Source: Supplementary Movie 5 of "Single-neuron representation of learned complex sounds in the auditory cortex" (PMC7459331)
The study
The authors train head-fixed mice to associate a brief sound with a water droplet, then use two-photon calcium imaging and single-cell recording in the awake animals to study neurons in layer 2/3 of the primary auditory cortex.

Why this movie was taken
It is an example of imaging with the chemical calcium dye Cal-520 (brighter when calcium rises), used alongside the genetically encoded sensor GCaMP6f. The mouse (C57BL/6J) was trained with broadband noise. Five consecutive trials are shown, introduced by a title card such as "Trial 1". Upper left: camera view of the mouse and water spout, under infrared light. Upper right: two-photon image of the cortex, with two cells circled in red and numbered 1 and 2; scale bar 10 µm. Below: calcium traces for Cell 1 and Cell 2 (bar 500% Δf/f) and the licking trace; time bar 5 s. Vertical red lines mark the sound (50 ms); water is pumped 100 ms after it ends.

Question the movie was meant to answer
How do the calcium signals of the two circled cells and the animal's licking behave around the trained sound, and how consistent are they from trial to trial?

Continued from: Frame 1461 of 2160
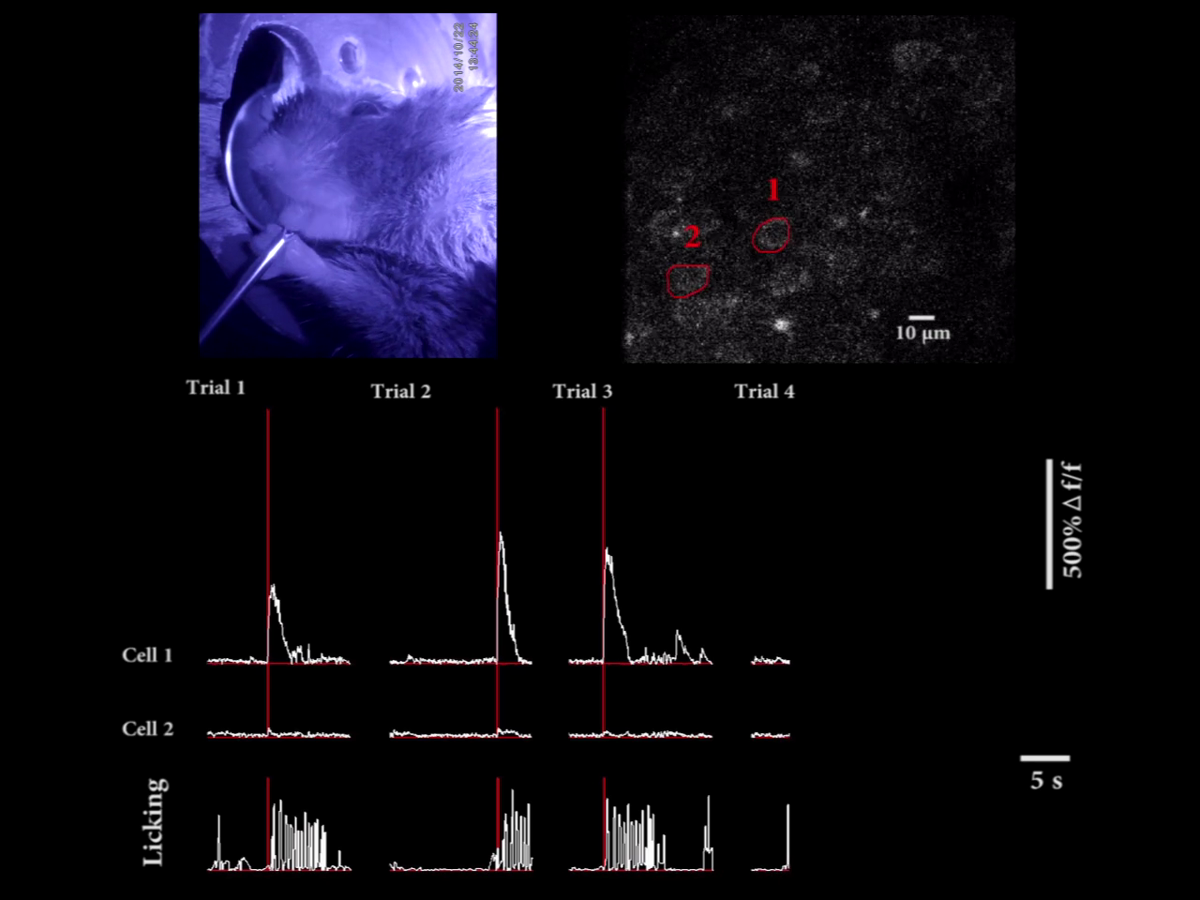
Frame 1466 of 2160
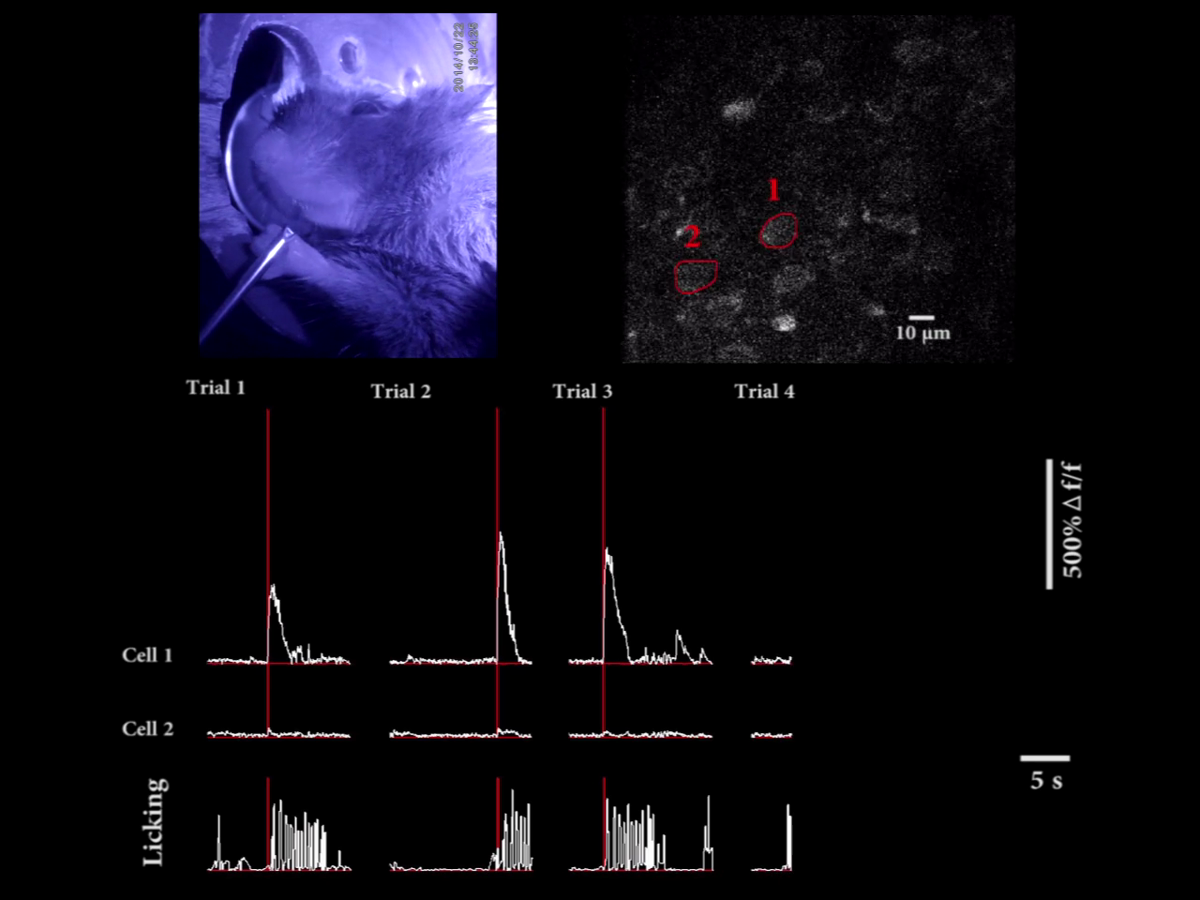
The mouse follows its uncued contact with a second lick-like deflection, about a quarter of a second after the first and nearly as tall, while its jaw lifts back from the spout and the paw stays put. That spacing fits rhythmic licking, so this is probably a brief check for water made without the cue.

Cell 1 shows only a baseline-sized ripple and stays dim inside its outline. After the noise in Trial 3 it was past half its height within about a tenth of a second, so a comparable burst tied to this movement should already be visible. Its absence strengthens the case against licking as the driver, with the caution that the tissue has shifted about 3 µm and probably in depth too. Cell 2 is also flat.

An uncircled cell above Cell 1 more than doubles in brightness within one video sample. The shift sharpened a few other profiles, but this cell was not bright when a similar plane was in view earlier in the wait, so firing around the time of the movement is the likelier reading. If so, the mouse's uncued lick is accompanied by activity in another neuron while Cell 1 stays silent.

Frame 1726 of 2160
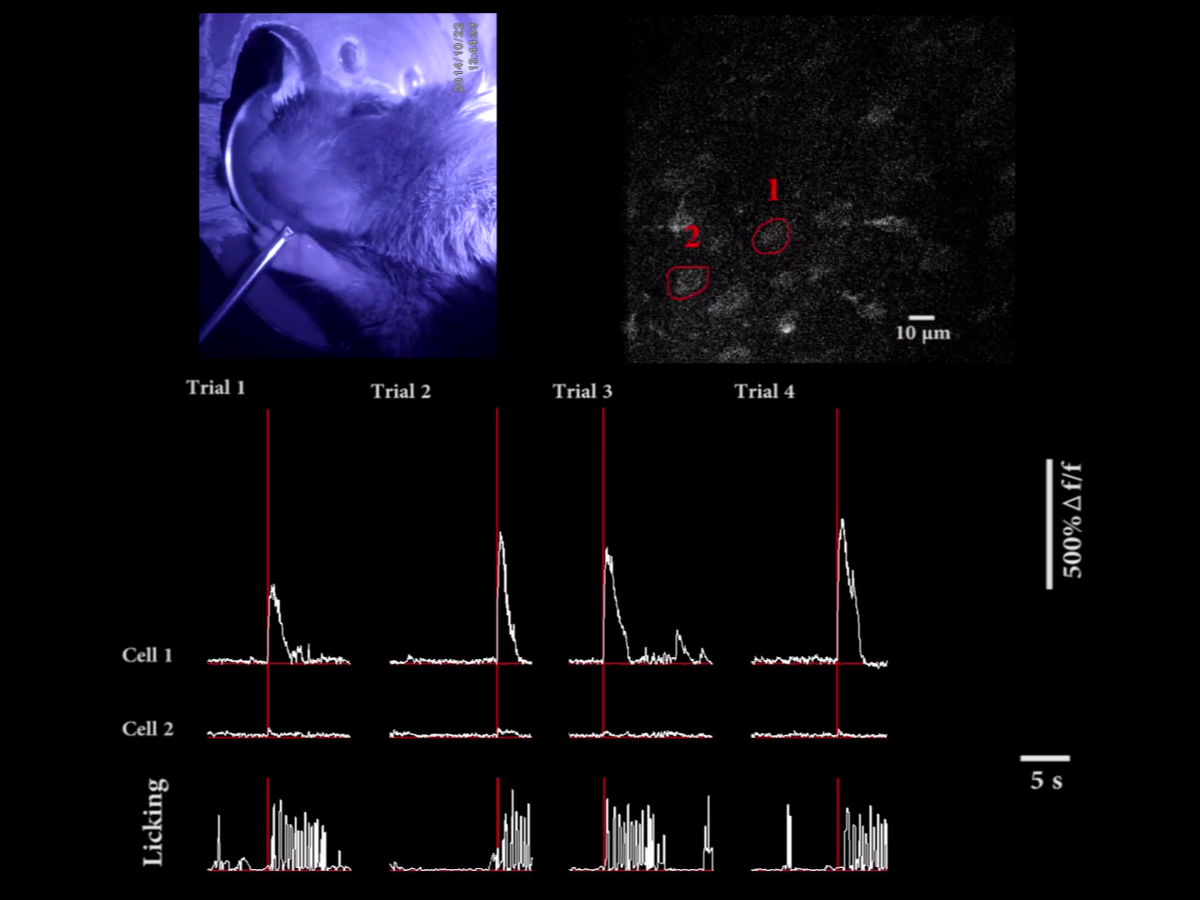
Cell 1 bursts to the learned noise for the fourth time in four trials, and this trial contains its own control: two uncued licks left the cell at baseline, whereas the noise about 5 s later drives Cal-520 to roughly 550% Δf/f. The rise is nearly complete while the paw is still on the spout and the lick trace is flat; licking begins about 0.8 s after the sound. Peaks of 300, 500, 440 and 550% fit variable spike number better than a steady trend. The sound came at about 8.7 s, again at an unpredictable delay.

A bump interrupts the decay about 1.5 s after the sound. The landmarks have not changed at that point, so extra spikes are likelier than a focus shift. The uncircled neighbour below Cell 1 also brightens, about half a second and again about a second after the sound, so local activity seems to outlast the 50 ms noise. Cell 1 then drops steeply to below baseline just as the paw lowers and the plane changes, so its final shut-off is not real timing, and its state during the remaining licking, which still continues 5 s after the sound, is unseen.

The neuropil brightens at the noise as before, and Cell 2's tiny blip is no larger, so it is not evidence of spiking there.

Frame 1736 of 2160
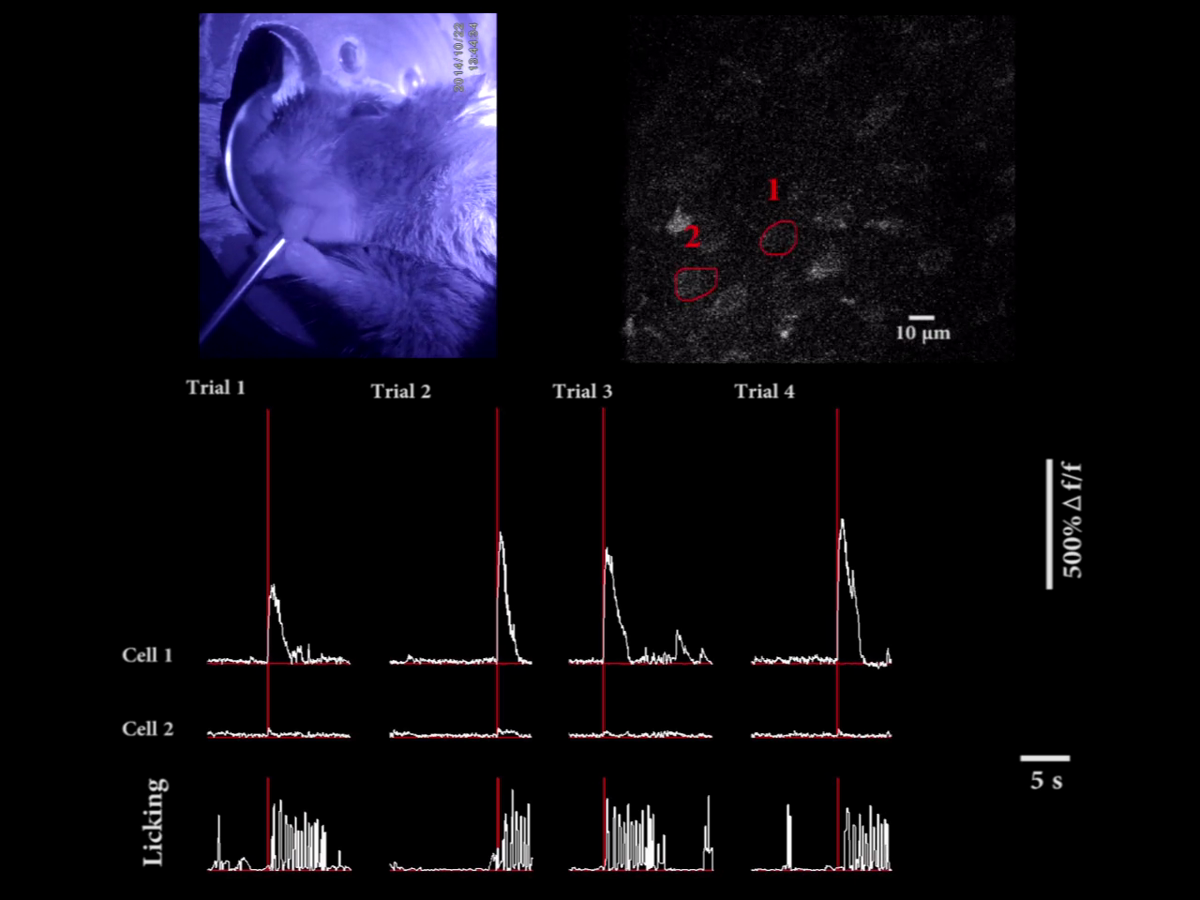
Cell 1 shows no real late response while the mouse keeps licking for water about 5 s after the noise. Its trace flicks up to roughly 50% Δf/f, about a tenth of this trial's peak, and is back within a few tenths of a second, but the change comes from the tissue. Cell 1 had been out of plane, fainter than its own resting level. For a moment the brain shifts back toward its usual position, neighbouring profiles reappear, and the cell regains about its normal resting brightness. Then the tissue moves away again by about 3 µm, and Cell 1 and those profiles fade together.

The fall is also far quicker than calcium left a cued burst, which took about 2 s, so spikes are not needed to explain any of it.

The mouse brings its mouth back to the spout with its paw still raised there, adding another lick to the bout. Cell 2 shows no clear event. The brief view of Cell 1 at resting brightness in the middle of vigorous licking gives a little more evidence that licking does not reproduce its response to the noise.

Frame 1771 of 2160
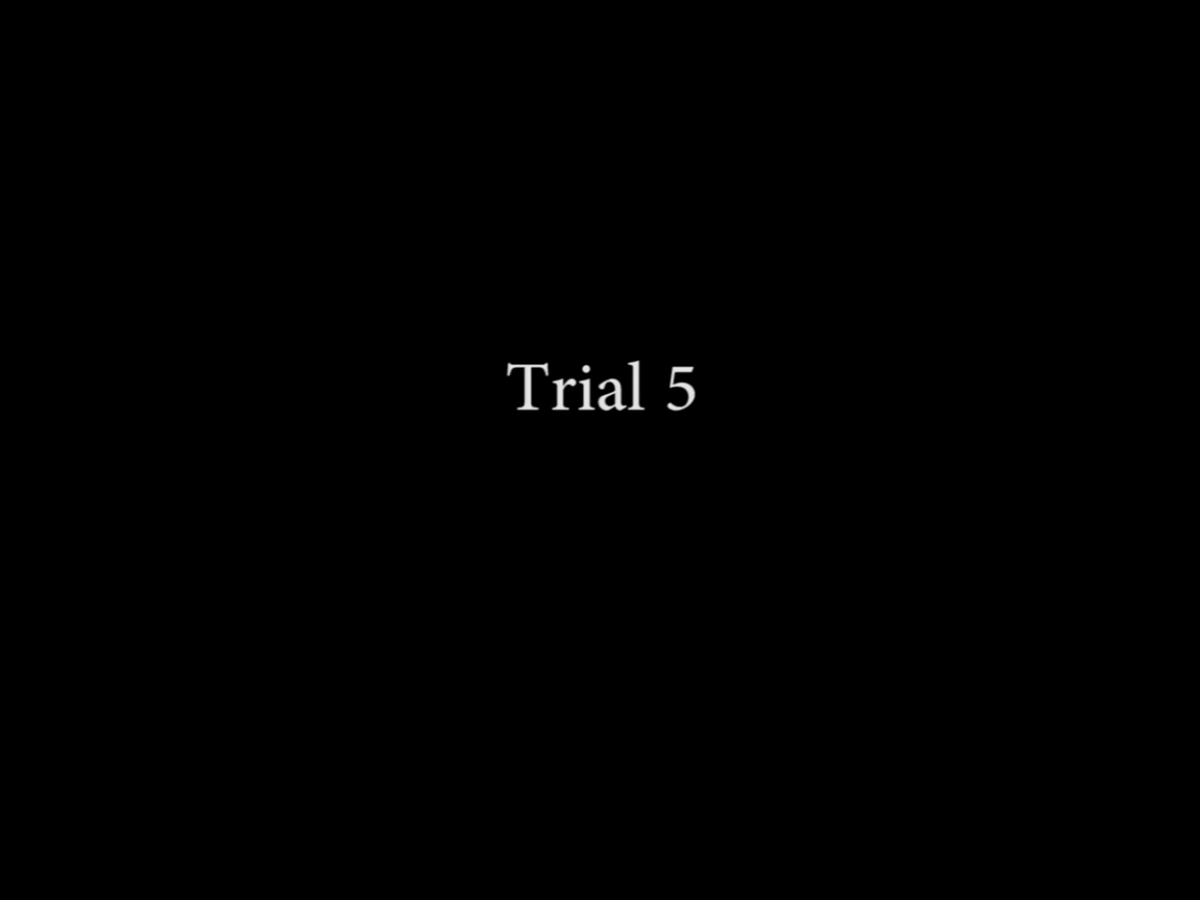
The Trial 5 card hides the mouse and cortex, so neither cell can be judged here. Trial 4 closed with the mouse still licking about 5 s after the noise and Cell 1 out of plane, so its exact calcium level and the end of that lick bout were not recorded.

Across four trials, the first strong licking came roughly 0.3 to 1 s after the noise, while Cell 1's calcium rise stayed locked to the sound. Auditory drive to this cell therefore seems steadier than the circuits that turn the cue into tongue movement, which probably vary with posture and motivation.

A fifth locked burst would strengthen the case for reliability, and a failure would show its limit. Neither could show that training created the response, or that Cell 1 prefers this noise, because the movie includes no untrained animal and no other sound.

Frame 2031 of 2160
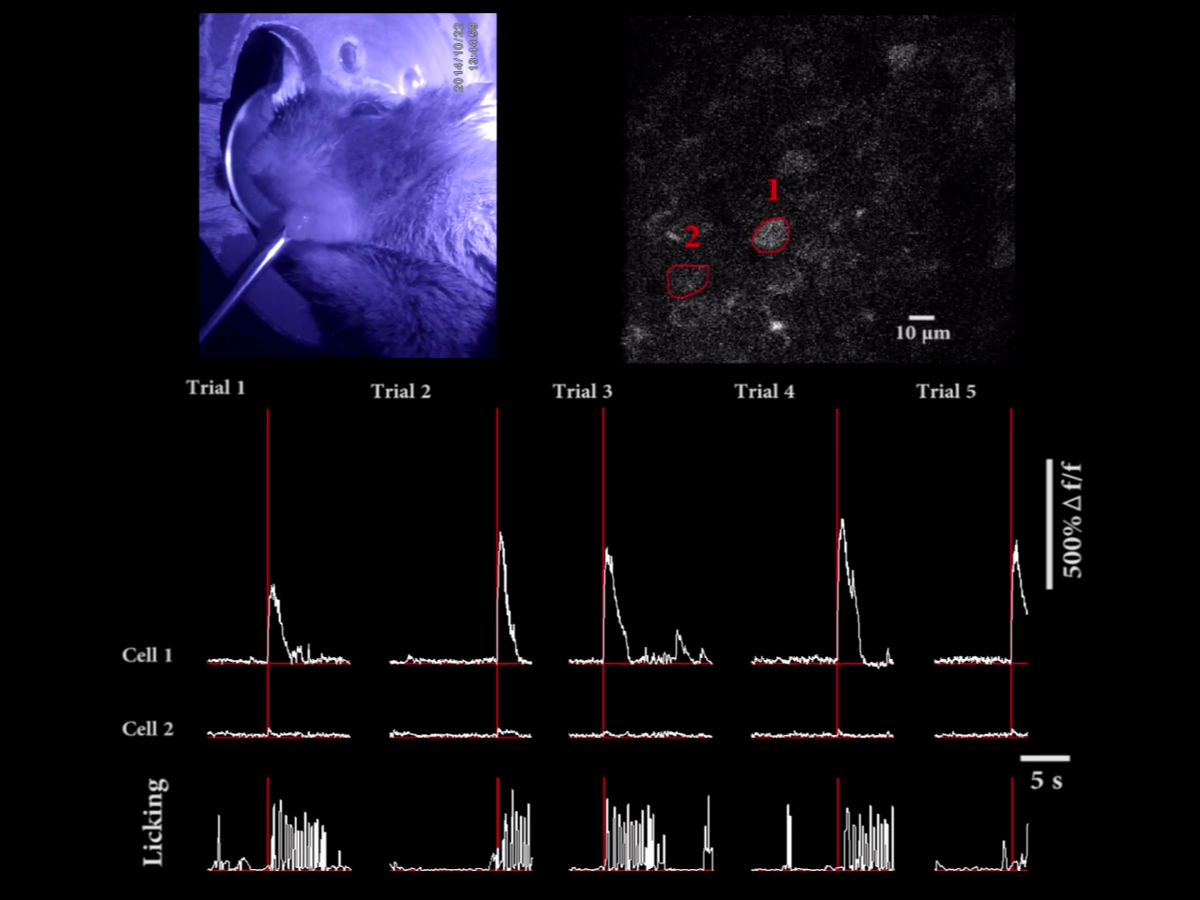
Cell 1 bursts to the learned noise for the fifth time in five trials, and loses more than half of its peak before strong licking begins. After about 7.6 s near baseline, Cal-520 leaps to roughly 460% Δf/f at the sound and has fallen to about 190% some 1.6 s later. Only now, with its paw dropped and mouth at the spout, does the mouse produce a large lick deflection, so my earlier 0.3–1 s latency range was too narrow. Most of the calcium surge therefore cannot be a consequence of vigorous licking, although small movements and early water could still contribute.

A smaller uncued deflection about 0.8 s before the noise left Cell 1 and the neuropil dark, again separating the response from mouth or paw movement. Early in the wait, three uncircled cells, including the neighbour below Cell 1, flared while Cell 1 stayed flat and the plane was steady, so they probably fired spontaneously.

At the noise the neuropil brightens across the field and the cell beside Cell 1 doubles briefly, as it did in Trial 3 but not on every trial. Cell 2 again rises no more than its surroundings. The noise thus reaches the whole patch, but neurons differ sharply in how strongly and how reliably they turn it into spikes.

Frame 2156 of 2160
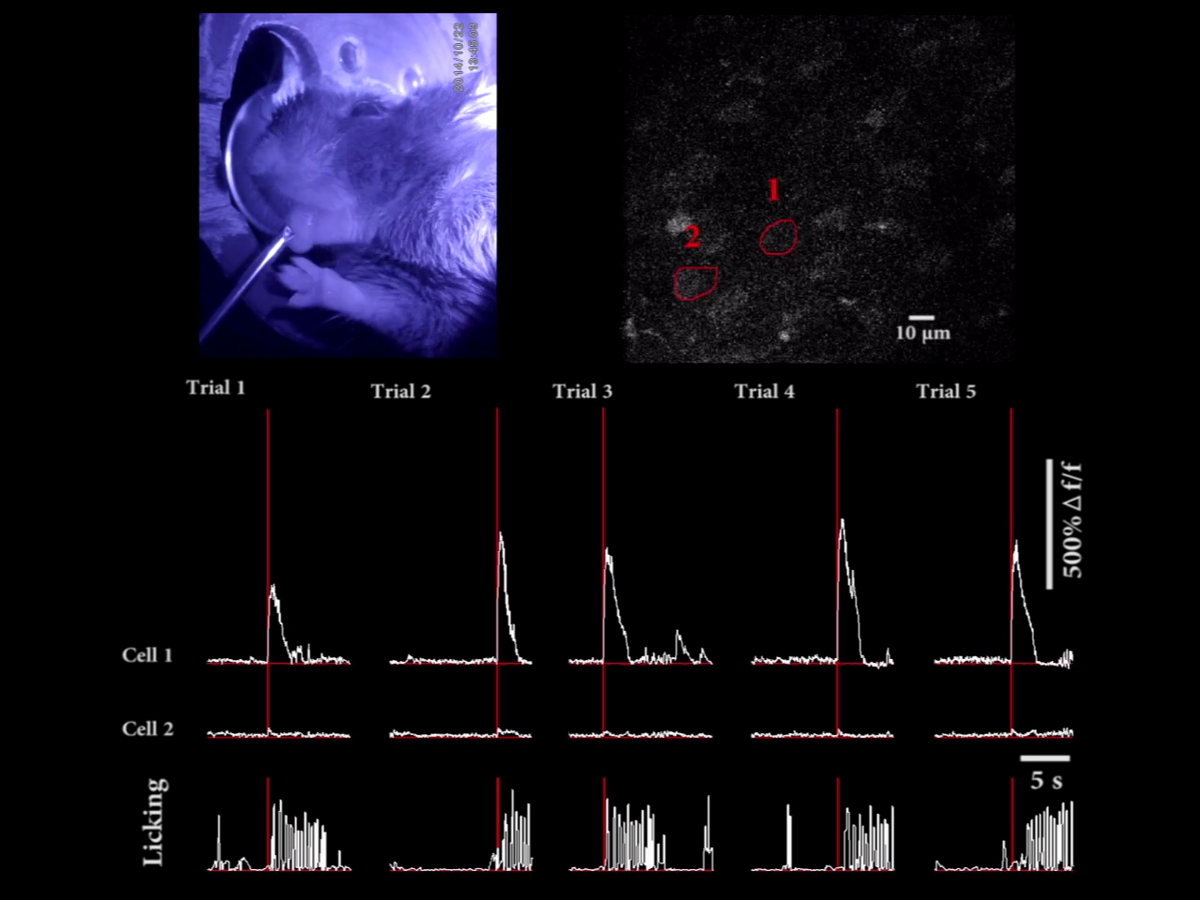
Cell 1's cued burst dies away while the mouse is only starting its water-driven lick bout, so calcium in this cell and consumption again separate in time. Cal-520 is down to about a quarter of its peak 2.3 s after the noise, whereas rhythmic licking runs from roughly 1.6 s to the end of the record, past 6 s, with the paw dropping, returning to the spout and dropping again. The last step down to baseline is abrupt and comes as the tissue shifts and Cell 1's neighbours change, so the end of the decay is not seen.

Near the end, Cell 1 flickers by up to about 50% Δf/f, above and below baseline. Each upward flick occurs when the usual landmarks swing back into view and takes the cell only to about its resting brightness, so lick-linked motion explains it, and the similar wobble in Cell 2, without spikes.

Across five trials, Cell 1 surged every time (about 300–550%), locked to the noise despite lick latencies of 0.3–1.6 s, while Cell 2 never exceeded the brightening of the neuropil around it at the sound. Whether learning produced this remains untested here.

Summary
Sound reaches auditory cortex through brainstem and thalamus, and layer 2/3 neurons admit calcium when they spike, which Cal-520 reports. The noise came about 6, 11, 3.4, 8.7 and 7.6 s into the five trials (by the trace's time bar; the camera clock runs about a tenth shorter), so elapsed time alone could not cue the animal. Each time, Cell 1 rose steeply at the sound, to roughly 300, 500, 440, 550 and 460% Δf/f, probably through a burst of spikes, and fell to half its peak 1.2–1.9 s after the sound. Each time, the neuropil also brightened across the whole field and faded within about a second, before vigorous licking and sparing a vessel-like patch. Cell 2's small blips were no larger than this surrounding signal. A few uncircled cells fired on some trials or without any cue, some together with weak uncued rises of Cell 1 late in Trial 3. Strong licking began about 0.3–1.6 s after the noise and usually lasted for seconds. Uncued licks or mouth contacts did not reproduce the surge. During licking the tissue moves and Cell 1 often leaves the plane, so the ends of its decays and its silence there are uncertain.

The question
Within these five trials, Cell 1 responds to the trained sound every time, with fixed timing but nearly twofold variation in size; Cell 2 shows no response beyond its neuropil. Licking follows every sound but starts at variable delays. Frame 1031 shows Cell 1 surging as the lick trace only begins to lift, frame 1466 shows two uncued licks without a surge, and frame 2156 shows all five trials together. The movie answers the question clearly for consistency and the order of events. It answers only partly what Cell 1 encodes: sound and learned expectation are inseparable, early water could prolong the response, and no untrained animal or other sound is shown. In the same study's GCaMP6f example, a cell that barely responds before training responds strongly afterward, which makes learning plausible here but does not test this cell.

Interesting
First, the same noise lights the neuropil everywhere but gives a large response in one soma, while others respond on some trials or not at all. Input may be broad and output sparse, with Cell 1 favoured by its synapses or excitability. In later work on sound–water learning, including noise training, strongly responsive cells rose from about 0.5% to 2.8% of layer 2/3 neurons, and learned chords evoked bursts of about 8 spikes, against 4 in spontaneous bursts [PMC10703882]. I am confident of the neuropil response and moderately confident of this reading. Imaging axons and somata separately would test it.

Second, Cell 1's calcium peaks about half a second after a 50 ms sound, Trial 4 has a second bump, and the neighbour below fires about a second after the noise in Trials 2 and 4. Activity may outlast the stimulus through recurrent excitation or reward input, although dye kinetics contribute. Confidence is moderate. Cell-attached recording with water omitted on some trials would test it.

Third, more than 7 s after the Trial 3 noise, Cell 1 and its neighbour brightened together with the tissue already back in plane. This could be spontaneous network firing or reactivation of the cue response. I am fairly confident that it is activity and unsure of its meaning. Motion-corrected volumetric imaging of many cells could test whether such events recruit the same cells as the noise.

